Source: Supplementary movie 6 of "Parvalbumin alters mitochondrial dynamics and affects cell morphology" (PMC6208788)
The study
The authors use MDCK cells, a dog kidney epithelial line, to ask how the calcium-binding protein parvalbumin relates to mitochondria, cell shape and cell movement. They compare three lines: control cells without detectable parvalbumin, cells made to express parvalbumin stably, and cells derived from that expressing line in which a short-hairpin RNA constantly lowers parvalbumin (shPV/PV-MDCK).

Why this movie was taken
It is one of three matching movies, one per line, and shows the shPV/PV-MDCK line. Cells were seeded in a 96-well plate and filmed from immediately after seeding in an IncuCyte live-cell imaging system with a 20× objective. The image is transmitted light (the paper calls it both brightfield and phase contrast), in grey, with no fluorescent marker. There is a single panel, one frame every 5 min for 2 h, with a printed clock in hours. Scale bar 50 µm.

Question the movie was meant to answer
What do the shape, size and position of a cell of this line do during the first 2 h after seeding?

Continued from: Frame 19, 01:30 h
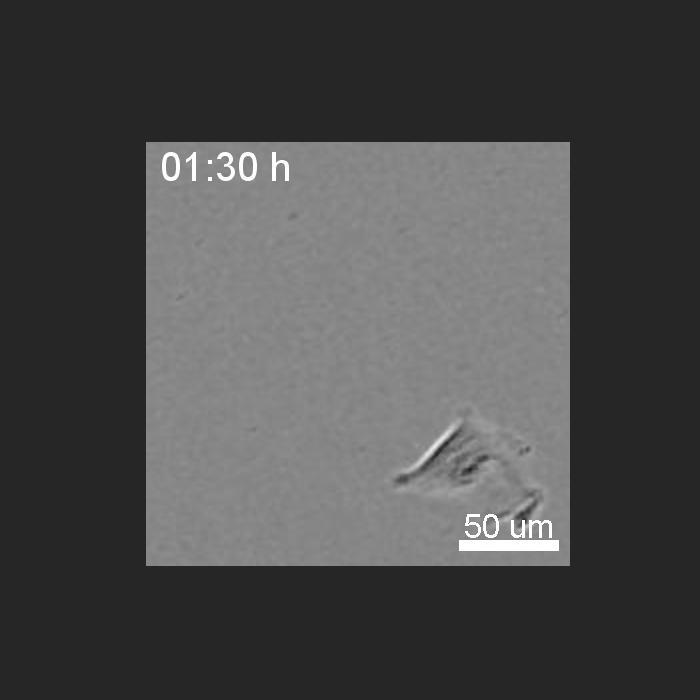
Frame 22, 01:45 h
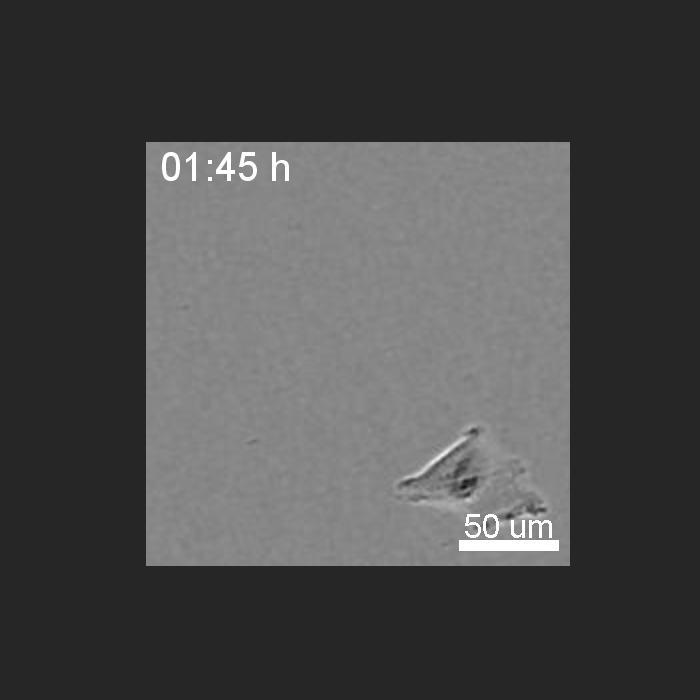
The cell has nearly stalled: it keeps remodelling its edges without carrying its body forward. Corrected for about 6 µm of field drift, the dark nucleolar region wobbles by a few micrometres and ends within about 4 µm of its start, with no forward gain. The tail, which had been slipping steadily, now stays within about 3–4 µm of its site. Its tip broadens within 5 min into a blunt end with two corners about 6 µm apart, probably because adhesions have re-formed or strengthened there.

At the front, a ragged lamella spans the two outposts again by the first 5 min, so the lamella I thought lost either regrew quickly or had only been faint. The far corner gains only about 3 µm and its fold breaks into small ruffles, while the flank withdraws about 6 µm. Probably actin protrusion continues without enough adhesion to pull the body. Because the tail and nucleus stop together, rear braking cannot be excluded. The old spur persists as a dense knob at the end of the taut rear edge, probably a lasting side anchor.

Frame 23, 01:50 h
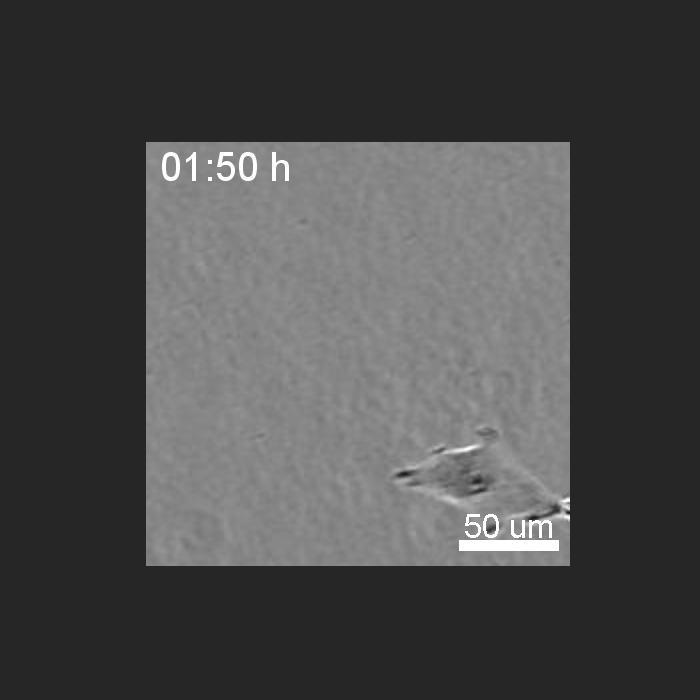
The cell stretches between its ends while its body barely moves. Corrected for about 4 µm of field drift, the blurred dark nucleolar region shifts by only about 3 µm. The tail tip even gains about 4 µm outward, supporting re-formed adhesions there.

At the far corner, bright and dark strands now fork past a pinched point and out of view, where nothing lay 5 min ago. The corner may have extended a process by at least 7 µm, or a neighbour or loose refractile body may have entered and touched it; this frame cannot decide. Meanwhile the flank loses its ragged outpost, and a smooth, straight edge lies about 4 µm further in, probably because protrusion there ended and tension is aligning toward the corner.

The rear edge loses its straight line. It bulges outward by about 4 µm near the tail, with a small ruffle or bleb, but draws in about 6 µm beside the old spur. The spur becomes a rounded knob and slips about 5 µm, so this anchor is probably yielding.

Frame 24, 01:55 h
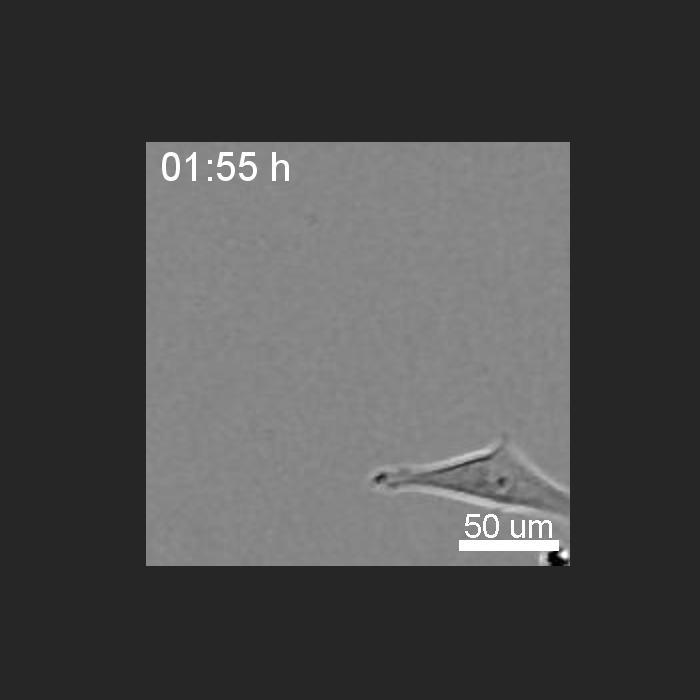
The stall has ended: the cell's body moves forward again while its two ends pull apart, making a long, tense spindle. Corrected for about 6 µm of field drift, the nucleolus moves roughly 7 µm toward the far corner, about 1.4 µm/min. The opposite tip lies about 15 µm further outward, with a dense knob and ragged edges, so the structure I called a tail has probably become a second protrusive end. Sharper focus may reveal thin membrane missed earlier, so its growth rate is uncertain.

The cell thins between that tip and the nucleus, and the earlier rear bulge gives way to a smooth, taut edge, consistent with actomyosin tension along both flanks. The old spur slips about 5–6 µm and shrinks to a point, so its adhesion still holds partly.

At the far corner, the pinch is replaced by a broad arm continuing out of view, favouring the cell's own extension, although contact beyond remains possible. A compact, refractile object enters nearby, perhaps a rounded cell or debris, without visible contact.

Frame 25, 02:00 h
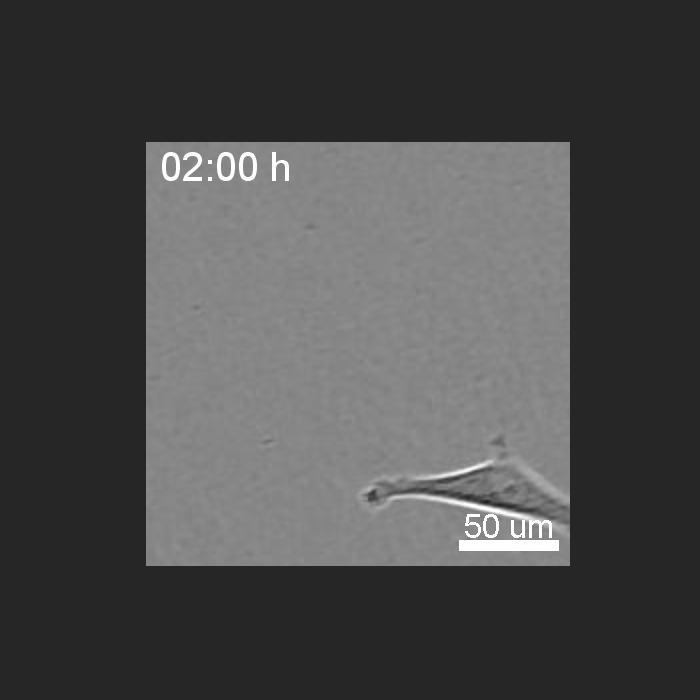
The cell is giving up its side anchor and drawing out further into a two-ended spindle. Corrected for about 5 µm of field drift, the cell edge at the old spur withdraws roughly 7 µm, leaving a small triangular patch near the spur's former tip. The patch is probably adherent membrane that stayed behind when tension pulled the body away, perhaps still joined by a thin strand. The neighbouring flank draws in about 3–4 µm, as expected once that support weakens.

The end furthest behind still does not act as a retracting tail: its knob gains about 3 µm outward, shifts about 5 µm sideways and keeps a ragged, probably ruffling rim. The less distinct nucleolus moves about 6–7 µm the other way, so the cell stretches while its body keeps crawling at much the same pace as before; loosening the side anchor brought no clear burst of speed.

The refractile object has left faster than drift explains, so it was probably loose. Within 2 h, this cell has repeatedly swapped fronts and anchors without settling into one shape.

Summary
An isolated MDCK cell moves by pushing out lamellae, probably through Rac/Arp2/3-branched actin, while myosin II pulls against adhesions that hold, slip or release. Here the cell first spread almost evenly, from about 35–40 µm to 47–50 µm by 00:05, then broke symmetry by 00:10. It released one tail by 00:25–00:30 and became a spindle with a cord-like second tail, reaching about 140 µm at 00:35. That tail gave way by 00:55, while a smaller side attachment survived. The body then lurched nearly 40 µm into its own lamella by 01:05, re-spread as a fan and turned. From 01:15 its front broke up, and the body nearly stalled between 01:30 and 01:50 while its edges kept remodelling. By 01:55 it was crawling again, and at 02:00 it was a two-ended spindle extending out of view. Neither calcium, parvalbumin nor mitochondria were imaged, so their roles remain inference.

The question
Partly answered. For this cell the sequence is clear: it changes from a compact, skirted disc (00:00) to a long spindle with a thin tail (00:35), a short body with a broad lamella (00:55), a fan with separate outposts (01:30) and a spindle again (02:00). Its visible length ranges from about 35 to 140 µm without a steady trend, and its outlined area roughly doubles, from about 1,250 µm² to 2,600 µm² or more, by 00:10; later areas are unreliable because thin lamella, the scale label and the field edge hide parts of it. Corrected for about 20 µm of field drift, its nuclear region ends roughly 115 µm from its start along a curved path, in bursts and pauses.

In the matching movies, identified by their numbering, the single control cell also elongates and swaps ends, reaching about 110 µm, whereas the single parvalbumin-expressing cell stays compact, mostly 35–55 µm long and about 800–1,200 µm² in area. This cell therefore resembles the control more than the expressing cell, as expected if lowering parvalbumin reverses its effect. With one cell per line, that is only an illustration. Earlier work found that parvalbumin lowers mitochondrial volume in MDCK cells and that shRNA against it raises the mitochondrial marker COX1 again [PMC4634853]; in oligodendrocyte-like cells it shortens cell processes [PMC6646370].

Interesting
First, tail release and body advance were not consistently linked. The nucleus sped up as the first tail recoiled, but moved only about 5 µm during the second's 55 µm recoil; the lurch came afterwards. Front traction or stored tension may set the pace. Confidence is moderate; traction-force imaging with labelled paxillin and myosin II, at seconds per frame, would test it.

Second, the slipping tail stopped at 01:30–01:45, then apparently became a ragged, protrusive end by 01:55. This suggests that polarity stays reversible. Confidence is moderate, because focus changed; a Rac/RhoA biosensor, or local photoactivation of Rac in a tail, would test it.

Third, a triangular patch stayed behind at the side anchor at 02:00. It could be torn membrane, a retraction-fibre remnant, or part of the cell joined by an unseen strand. Confidence is low; a membrane dye with integrin and tetraspanin labels would distinguish these.

